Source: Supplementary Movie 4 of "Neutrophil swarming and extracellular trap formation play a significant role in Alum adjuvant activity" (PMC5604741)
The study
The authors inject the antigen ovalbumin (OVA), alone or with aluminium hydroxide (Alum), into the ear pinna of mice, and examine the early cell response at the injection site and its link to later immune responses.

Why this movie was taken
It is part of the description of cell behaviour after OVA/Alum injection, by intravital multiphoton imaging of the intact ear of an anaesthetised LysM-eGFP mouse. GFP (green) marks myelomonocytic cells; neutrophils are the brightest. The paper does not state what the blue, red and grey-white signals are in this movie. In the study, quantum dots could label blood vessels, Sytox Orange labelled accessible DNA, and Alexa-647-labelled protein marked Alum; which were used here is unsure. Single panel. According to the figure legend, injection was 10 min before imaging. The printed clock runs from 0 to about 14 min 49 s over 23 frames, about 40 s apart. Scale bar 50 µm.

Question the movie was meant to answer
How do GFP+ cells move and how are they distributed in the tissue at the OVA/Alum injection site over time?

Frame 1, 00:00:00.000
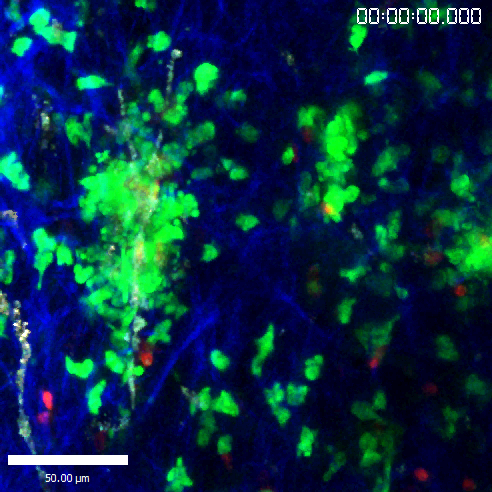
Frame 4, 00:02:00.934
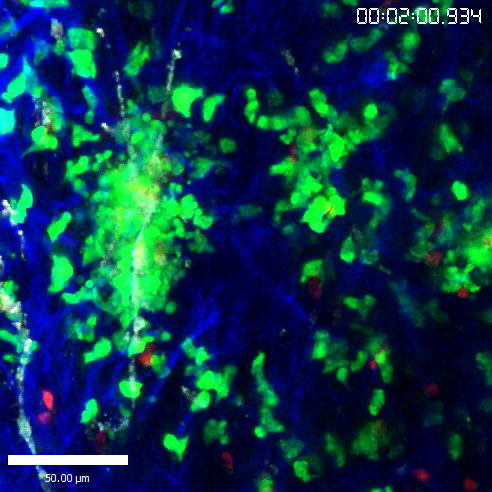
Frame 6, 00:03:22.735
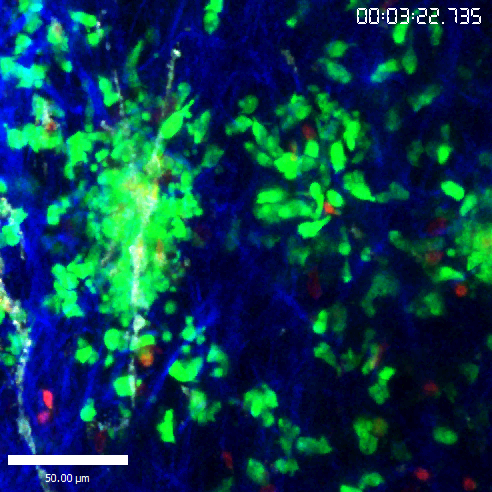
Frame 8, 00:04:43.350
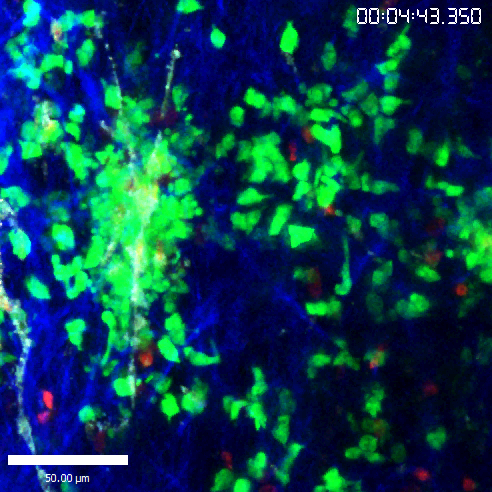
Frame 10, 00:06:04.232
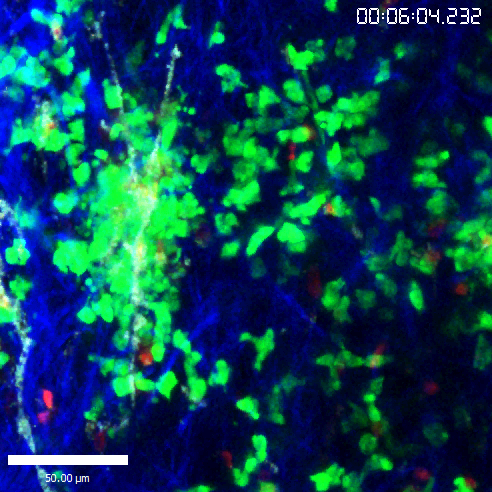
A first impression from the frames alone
Initially compact foci diverge: one consolidates while two loosen. Seen: the large aggregate roughly doubles its packed area, the compact smaller column opens by about 3 min and never recovers its first density, and the edge focus becomes loose. GFP+ cover rises in the tissue between the smaller cluster and the large aggregate. Inference: a dominant swarm may pull cells from weaker ones, or weak foci may end through local desensitisation or loss of their trigger. Within one field, this would be early selection of a winning site about 10-25 min after injection.

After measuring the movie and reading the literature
Two side swarms loosen as one grows
At one vaccine-adjuvant injection site in a mouse ear, two small clusters of GFP-bright cells (mostly neutrophils) loosened while the one large swarm grew and cells to its east drifted towards it; a second movie of the same spot, probably filmed earlier, shows the small clusters becoming denser.

What cannot be settled comes first: there is one site, no independent repeat among four other movies, no 3D data and no perturbation. The cause of the loosening is untested.

Neutrophils that gather in tissue do not treat all gathering points alike. In this film of a mouse ear injected with antigen and Alum, the largest of three foci grows and the two smaller ones loosen. The large one's packed area rises 2.4-2.7-fold at fixed thresholds but 21% after allowing for each frame's brightness, since the image brightens. The small column first becomes denser, then opens by frame 6 (cells seen separating). Contrary to the first reader, it partly re-packs at frames 12-19 at fixed threshold. The edge focus loosens too, with one partial return. Static landmarks move less than one pixel.

Do cells go to the winner? East of the large swarm they drift towards it in 4 of 4 windows, 0.7-1.45 um per frame; drift from the west is not clearly inward. Image correlation agrees with the leftward drift. Tracks leaving the small cluster mostly go left (14 of 21, 3 right), but tracks from further east do so equally, and only 0-3 tracks reach the large swarm's rim, depending on linking. So drift is shown; poaching is not.

Movie 2 registers onto this film at r=0.93: the same tissue at another time. There the small cluster is assembled from almost nothing and the edge focus condenses. Movie 2 probably came first (about 80%), mainly because its end resembles this film's start. Evidence against includes a narrower large swarm at the join, a red spot that goes undetected and returns, and a late red signal that may be green bleed. Much of the loss of packing falls in the unfilmed gap. The near-side cells moved towards the small cluster in only 1 of 3 Movie 2 windows, and drift towards the large swarm already existed then. If the order holds, frame 1 shows mature satellites, not initial foci in an early contest. The '10 min' legend cannot fit both films.

The paper describes clusters forming, not dispersing. Cells leaving one cluster for another, and transient beside persistent swarms, are known in infected mouse tissue and zebrafish wounds. What remains new is the setting. Desensitisation, a spent trigger and a stronger rival cannot be told apart. The decisive test is tracking the original 3D stacks of both films, with acquisition times.

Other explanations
These overlap as causes, so they do not sum to one.
1. Capture by the dominant swarm as the main cause of loosening (about 20%). For: eastern drift, left-biased fates. Against: eastern control tracks shift as much, 0-3 complete transfers, drift predates loosening, partial re-packing.
2. Local ending of the satellite's signal - desensitisation, or a spent or engulfed trigger (about 45%). For: west-side cells leave in Movie 4 while the cluster opens. Against: no molecular readout; cells east of it still move towards it (0.8-1.5 um/frame, SEM 0.4-0.9), which fits either remaining attraction or passing flow; re-packing at the same place.
3. Depth or tilt change (about 15%). For: brightness rises about 65% and optics differ between films. Against: cells seen separating, landmarks fixed, brightening should make clusters look denser.
4. Display brightness makes the large swarm's growth (likely for part, about 10% for all). Relative threshold leaves +21%; flank width also uses a fixed threshold.
5. Movie 4 before Movie 2: satellites loosen, then re-form (about 20%). Points for it are the order evidence 'against' above.

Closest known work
Nearest opened: PMC9038224, review: 'Neutrophil migration out of cell clusters and re-routing to other clusters can be often observed under conditions of transient swarming in infected mouse tissues', citing Chtanova 2008, Kienle and Lammermann 2016 and Kienle 2021 (not opened). Same: cells leave clusters, re-route. Differs: infected tissue; this film does not prove re-routing. Left as new: only the setting, an Alum site, and satellites waxing and waning beside a persistent swarm.
PMC8298094 (opened), zebrafish wound: transient clusters form, dissipate and re-form (<1 h); others persist. Differs: scored per larva; no neighbouring-cluster comparison in passages read.
PMC6856356 (abstract only): receptor desensitisation and dispersal in zebrafish.
PMC7372224 (abstract only): swarm initiation.
PMC5604741 (source, opened): Alum swarms, no dispersal.
PMC7589265 (abstract only): Alum and human neutrophils ex vivo.

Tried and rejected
Lateral drift. Pure brightness artefact: cells visibly separate and relative threshold still diverges. 'Never recovers' at fixed threshold. 'Doubles' as a firm number. Movie 2 as independent repeat. Direct transfer: 0-3 tracks by setting. Cluster-specific drift: eastern control similar. Near-side flow reversal as firm evidence: 1 of 3 Movie 2 windows. New red body as firm order evidence: not detected after green subtraction in late Movie 2. A third (south) satellite: 0.89 to 0.61 in Movie 2, but fluctuating, and low in Movie 4 except up to 0.42 at frames 14-15.

